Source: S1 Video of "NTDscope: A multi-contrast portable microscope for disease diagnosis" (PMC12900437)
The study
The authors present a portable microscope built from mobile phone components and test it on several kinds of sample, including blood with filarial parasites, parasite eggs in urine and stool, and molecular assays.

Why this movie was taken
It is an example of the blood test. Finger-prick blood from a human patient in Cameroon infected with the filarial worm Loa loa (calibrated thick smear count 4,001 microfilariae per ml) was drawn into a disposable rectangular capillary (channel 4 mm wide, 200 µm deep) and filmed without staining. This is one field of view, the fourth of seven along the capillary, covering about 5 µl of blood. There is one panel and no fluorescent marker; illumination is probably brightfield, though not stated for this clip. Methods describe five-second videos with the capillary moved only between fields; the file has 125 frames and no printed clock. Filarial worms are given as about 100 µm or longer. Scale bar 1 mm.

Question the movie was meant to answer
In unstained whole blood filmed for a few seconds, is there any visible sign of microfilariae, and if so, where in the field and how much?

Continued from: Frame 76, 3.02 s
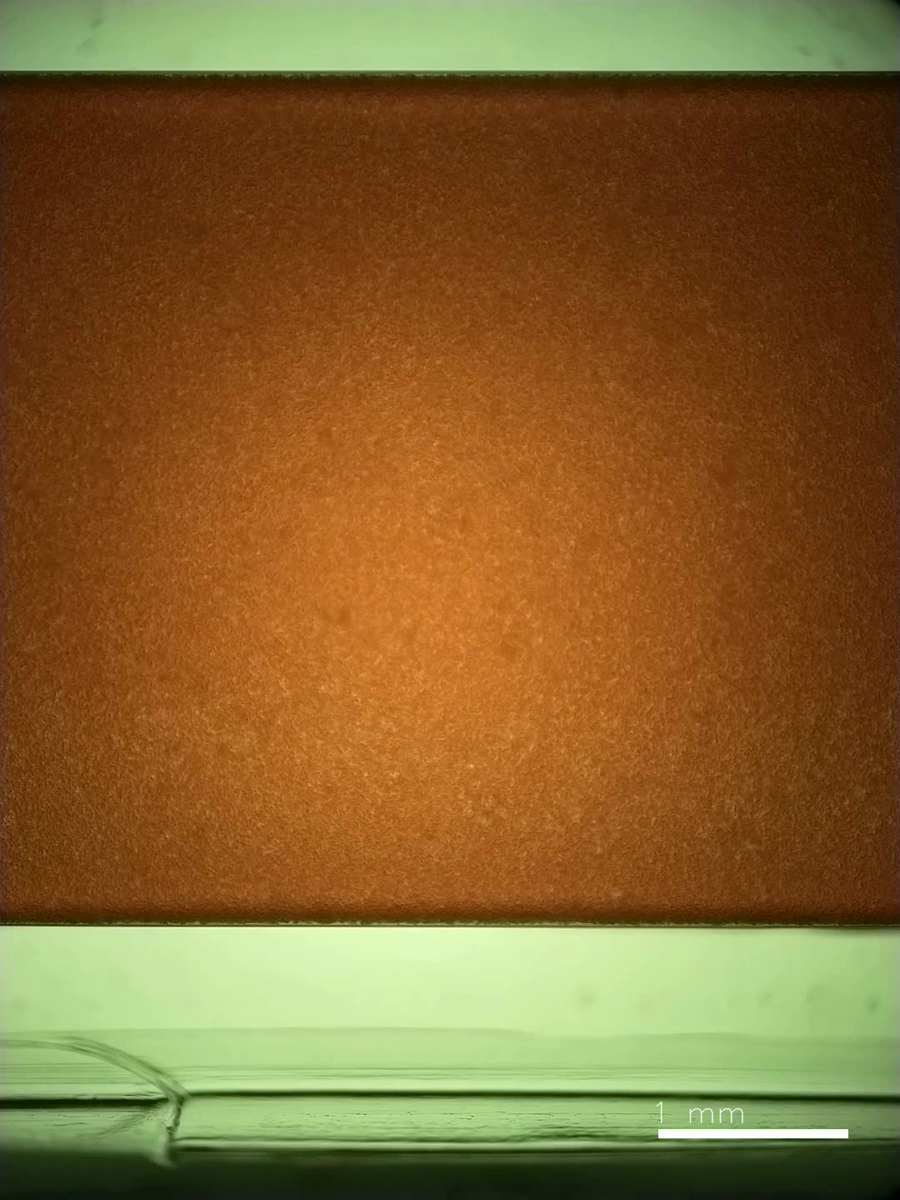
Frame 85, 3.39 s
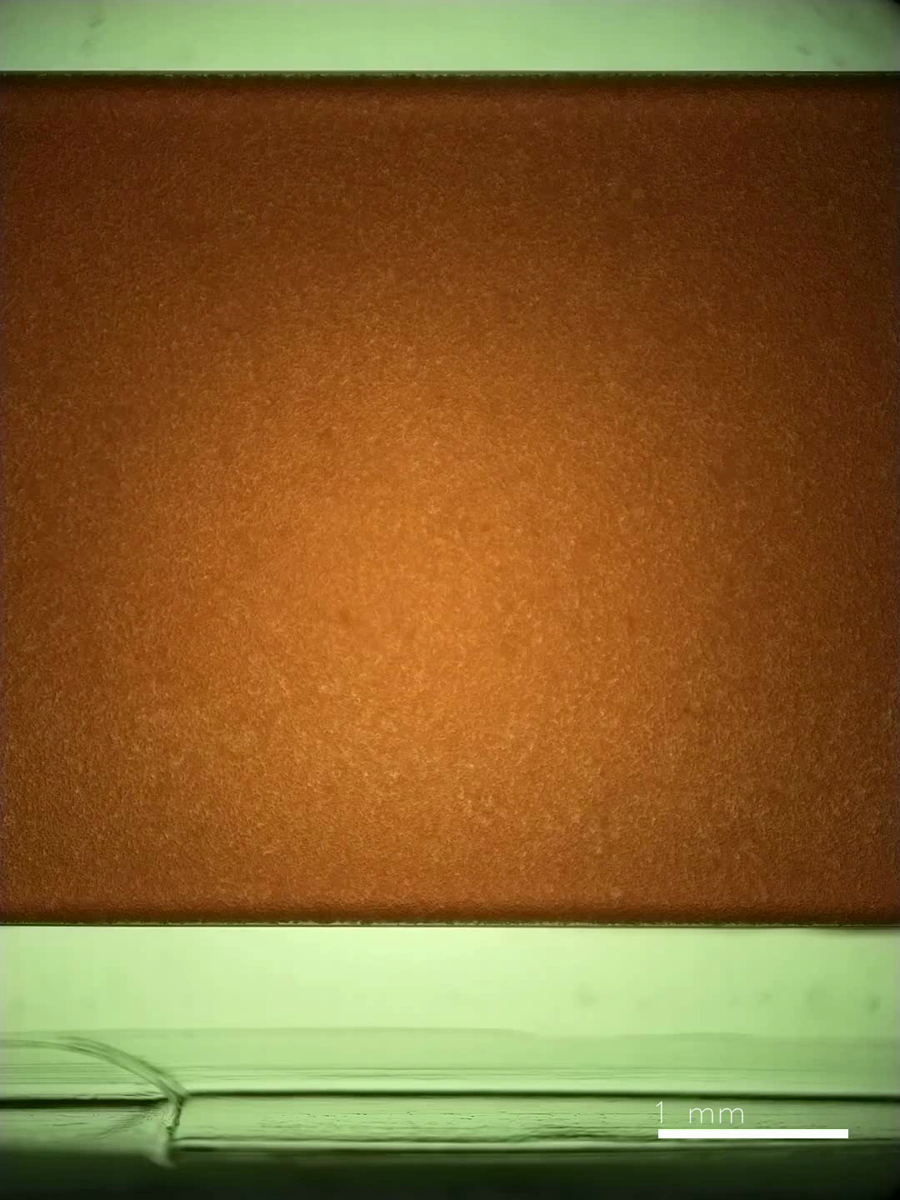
The second patch of crowded cells keeps its place and nearly all its darkness through 3.39 s, which fits a larva holding its bend. The first patch instead goes on paling without moving, as red cells spread back through it. The two sites therefore behave differently, which a shared image effect would not produce.

The strongest change in this interval lies about 0.25 mm from the first patch, toward the upper wall, where a dark spot breaks up almost completely. That is one body length away, so the animal that stirred the first patch may have shifted its effort there, though this is a guess.

About 1.6 mm from the first patch and 0.7 mm from the lower wall, another dark site is being reshaped, and some 40 further spots change over the field. The pale flecks between them hold still. Live, moving larvae remain much the best explanation; I still see no body outline.

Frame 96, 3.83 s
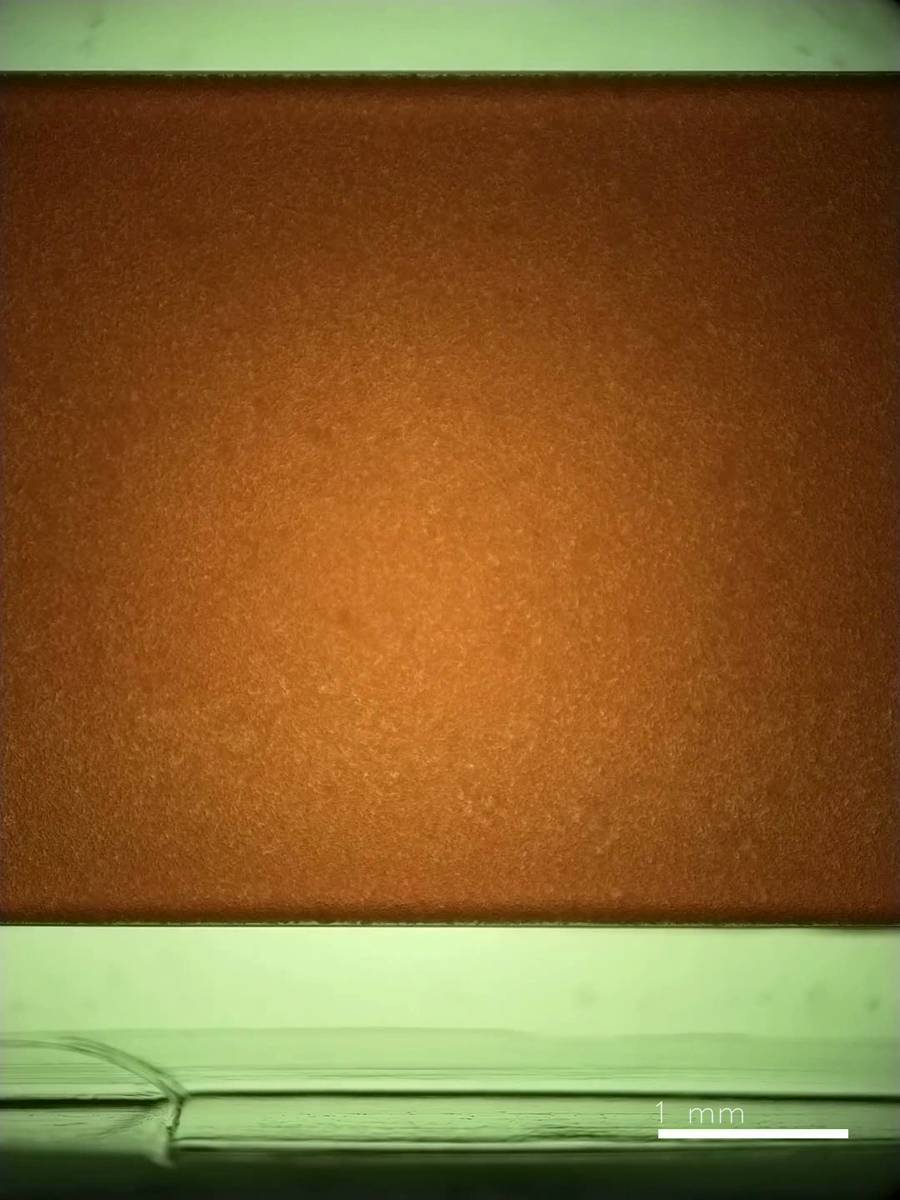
Several microfilariae are probably stirring the blood on both sides of mid-channel. In the half toward the upper wall the change is not diffuse: it is concentrated in separate spots a tenth of a millimetre or so across, with quieter mottling between them. At one, about 0.65 mm from the upper wall, the red-cell pattern is almost completely replaced in 0.4 s. That half is dimmer and noisier, so weak stirring there is harder to judge.

Toward the lower wall, the dark site about 0.7 mm from it grows nearly half again as dark, as if more cells were being packed into it. The second patch below mid-channel stays compact and dark, at about 0.1 by 0.07 mm, while the first is by now only a faint trace. Crowding that builds at one place, holds at another and disperses at a third, all in blood that isn't flowing, points to several independent sources of force rather than to one change in the image.

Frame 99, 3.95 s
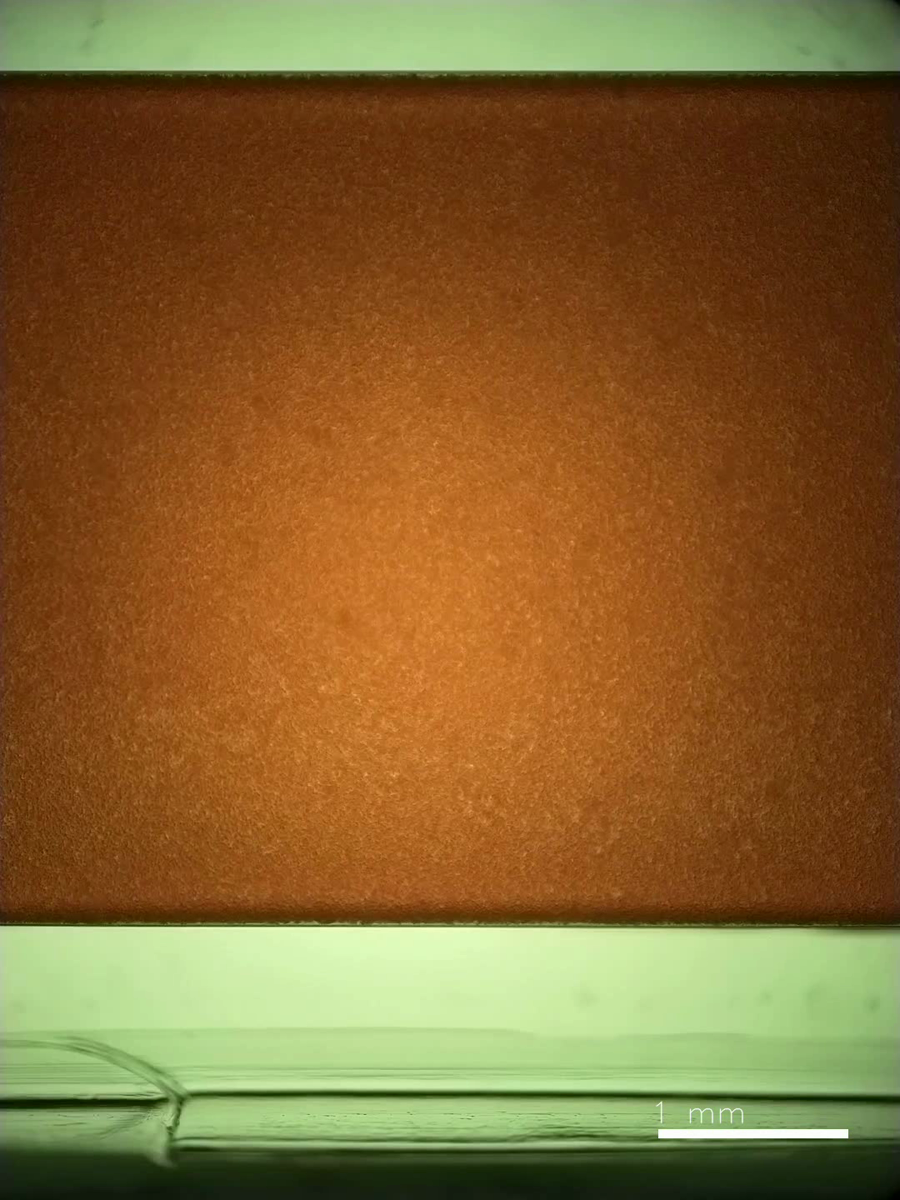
The blood stays at rest, and in this eighth of a second the stirring shows only as small changes. About 20 spots alter more than the quiet blood around them, but even the strongest keep most of their pattern. Among the most active are one about 0.8 mm from the lower wall and one 0.25 mm from the faded first patch, on its side toward the upper wall, so at least some sites that were already moving still are.

The second patch of crowded cells keeps its place and darkness, and the pale flecks between mid-channel and the lower wall, probably plasma gaps, keep their spacing. So little change in so short a time means that the larvae shift red cells slowly here, over several tenths of a second, rather than whipping them about from frame to frame. Packed red cells may damp the thrash, or the video may smooth over its fastest part.

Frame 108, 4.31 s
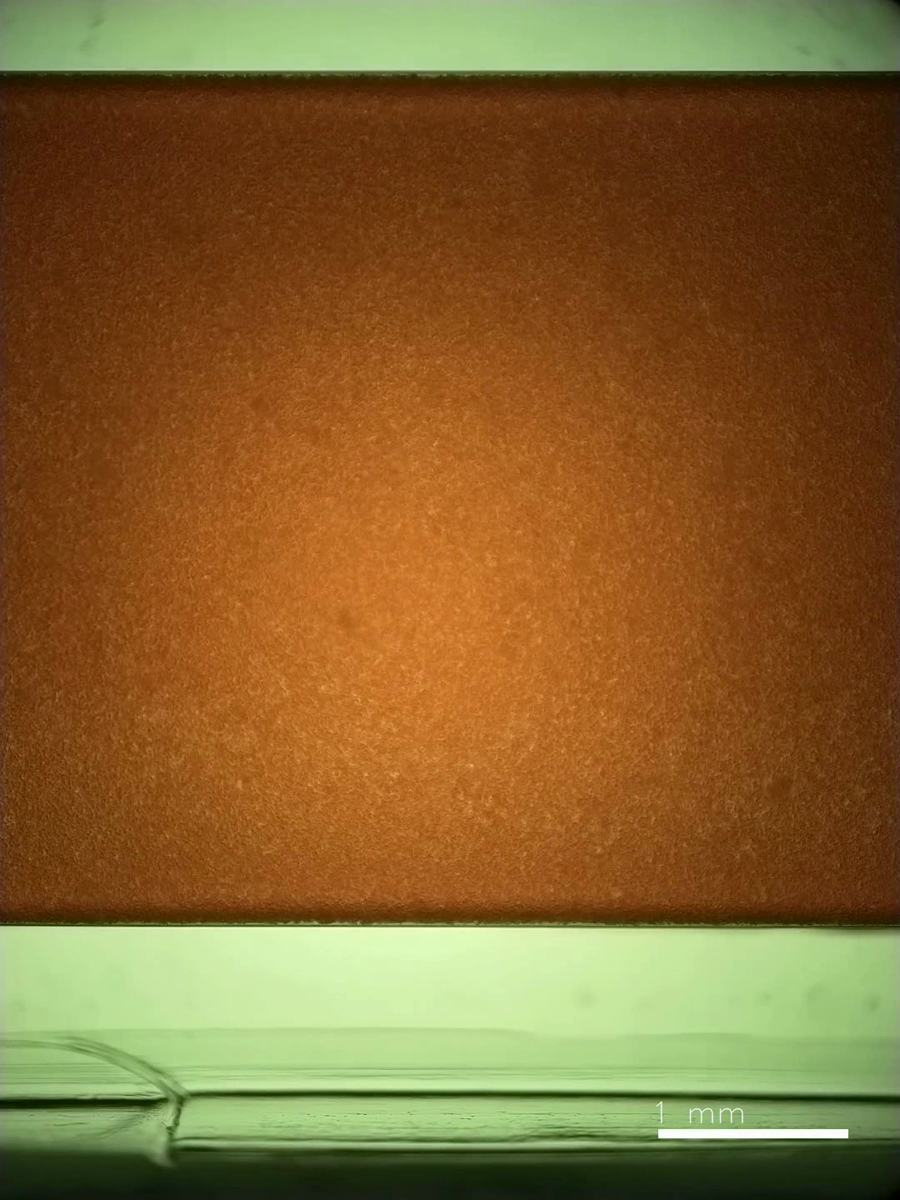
The clearest local rearrangement is now a dark patch about 0.7 mm from the lower wall, probably where a microfilaria is bending. It grows from about 0.14 to 0.17 mm long and shifts some 0.05 mm. A pale gap on one side of it closes while another opens on the opposite side, as if the crowd of red cells had been swept across and plasma had filled the space behind. Its neighbours beyond about 0.1 mm keep their places, so the push is very local.

The second patch below mid-channel, about 2.5 mm away, lengthens only slightly. At that distance the two can't be the same animal. About 30 other spots also change, including one just above mid-channel that has been active before. No body is resolved, but paired opening and closing of gaps in blood that isn't flowing is what a moving larva should cause, and I can't attribute it to a change in image sharpness.

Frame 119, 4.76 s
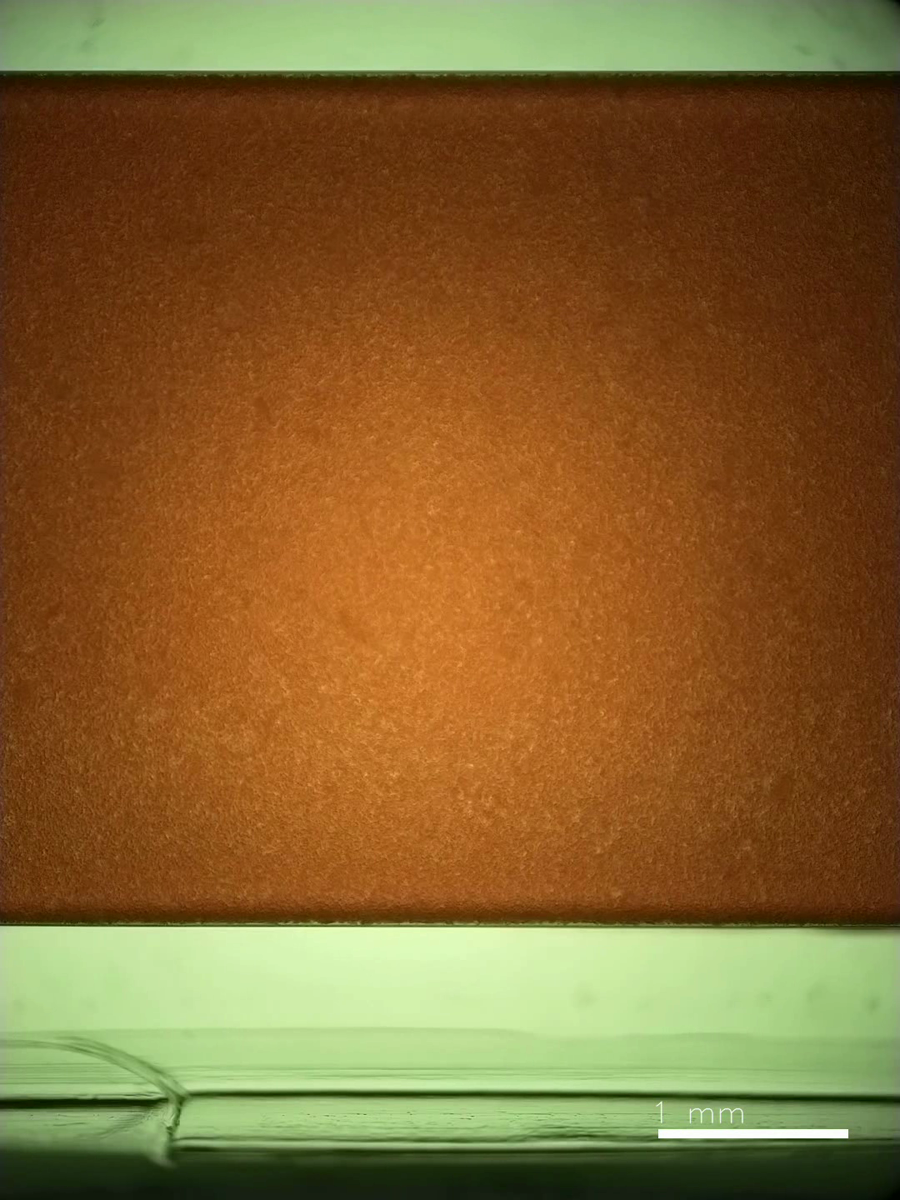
The second patch of crowded red cells is drawn out, most likely as the larva beneath it straightens or extends. It is compact at 4.31 s; by 4.48 s a second dark lobe has formed obliquely on its side toward the lower wall, and by 4.76 s the whole is a little over 0.2 mm long. That is nearly a larva's length, and a fixed mark on the capillary could not change this way. Nearby pale flecks keep their places.

The strongest change is elsewhere. About 1.1 mm from this patch, on the upper-wall side of mid-channel, three active spots form a chain about 0.6 mm long. That is longer than one larva, so it may be two animals, or one that has moved along.

The patch near the lower wall also lengthens, to about 0.19 mm. So at least three well-separated sites show red cells being moved within the same half second. The expected 17 or so larvae still can't be counted, because one animal can stir several spots.

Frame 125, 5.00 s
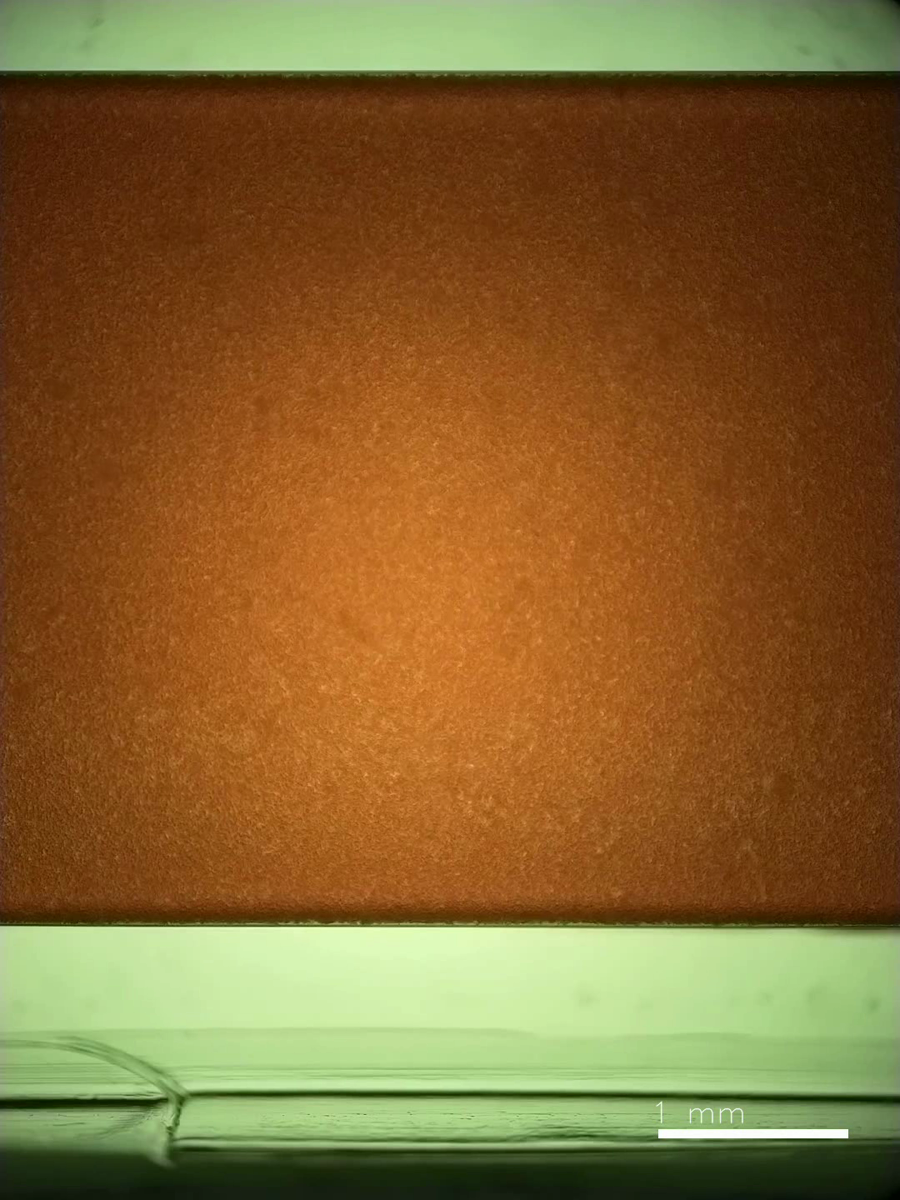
The red cells outside the active spots stay at rest to the end, and larvae are still disturbing some of them. The second patch keeps its oblique, two-lobed shape through 5.00 s, as a larva holding one posture would leave it. Meanwhile the chain of spots on the upper-wall side of mid-channel goes on changing, and about 20 spots in all alter clearly more than the quiet blood in this quarter second. The patch near the lower wall stays large and dark.

Over five seconds, then, the blood does carry a visible sign of microfilariae: small patches of red cells that are crowded, spread and shifted while the blood between them holds still. Neither settling, flow nor crawling white cells would do this, and change in the image alone would not keep building at the same places. The bodies stay hidden and fast thrashing is not seen, so this gives locations of stirring, spread across the channel, but not a count of larvae.

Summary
The patient's *Loa loa* larvae appear to be alive and moving in this fresh blood. They are seen through the red cells they displace, not as worms. From 0 to 5 s the blood doesn't flow: between the active spots, the pattern of pale flecks, probably plasma gaps, is almost unchanged even over four seconds. Scattered through it, patches about 0.1 mm across are rearranged more and more as time passes, and at one of them almost nothing of the original pattern is left after four seconds.

Four patches show it best. The first, below mid-channel, appears by 0.48 s, moves about 0.1 mm toward the lower wall by 2.4 s, then fades. A second gathers 0.9 mm along the channel by 2.8 s and is drawn out to just over 0.2 mm by 4.8 s. A third, about 1.1 mm from the lower wall, forms by 0.5 s and puts out a thin tail by 1.45 s. A fourth, 0.7 mm from that wall, darkens and is reshaped from about 3.5 s.

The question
Yes. The sign is local stirring of red cells, in spots spread across the whole width and length of the field. In most half-second stretches about 25 to 55 spots change at least five times as much as the quiet blood, and about half or more of them are active again at nearly the same place in the next half second, against about one in eight by chance. The number depends on that threshold and isn't a larval count, because one larva may stir several spots. The smear predicts roughly 14 to 17 larvae, depending on whether the scale bar or the stated channel width sets the volume. I see no worm outline. In the paper's movie of *Brugia malayi* in plasma, where worms are visible, the same comparison also finds disturbed areas with quiet surroundings. No uninfected blood was available to compare.

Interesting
1. The stirring is slow. Patches change over several tenths of a second and hold shapes for a second or more, unlike free thrashing. Packed red cells may resist the worm, or the video may smooth its fastest movements. Confidence that it is slow here is fair; the cause is a guess. Original-quality video, and blood diluted in plasma, would separate the two. Killed larvae should abolish the stirring.

2. The disturbance is very local. Pale flecks a tenth of a millimetre or so away keep their places while a patch is remade. Packed red cells, perhaps in rouleaux, may damp a push within a body length. Replacing plasma with saline to break up rouleaux should widen the stirred zone if so.

3. Active zones move. On the upper-wall side of mid-channel, a chain of spots shifted about 0.25 mm, one body length, toward that wall between about 1.5 and 3.9 s. This could be a larva travelling through the blood, or neighbouring larvae active in turn. Confidence is low. A longer film, with the red cells then lysed for a direct count, would tell how many spots each larva makes.

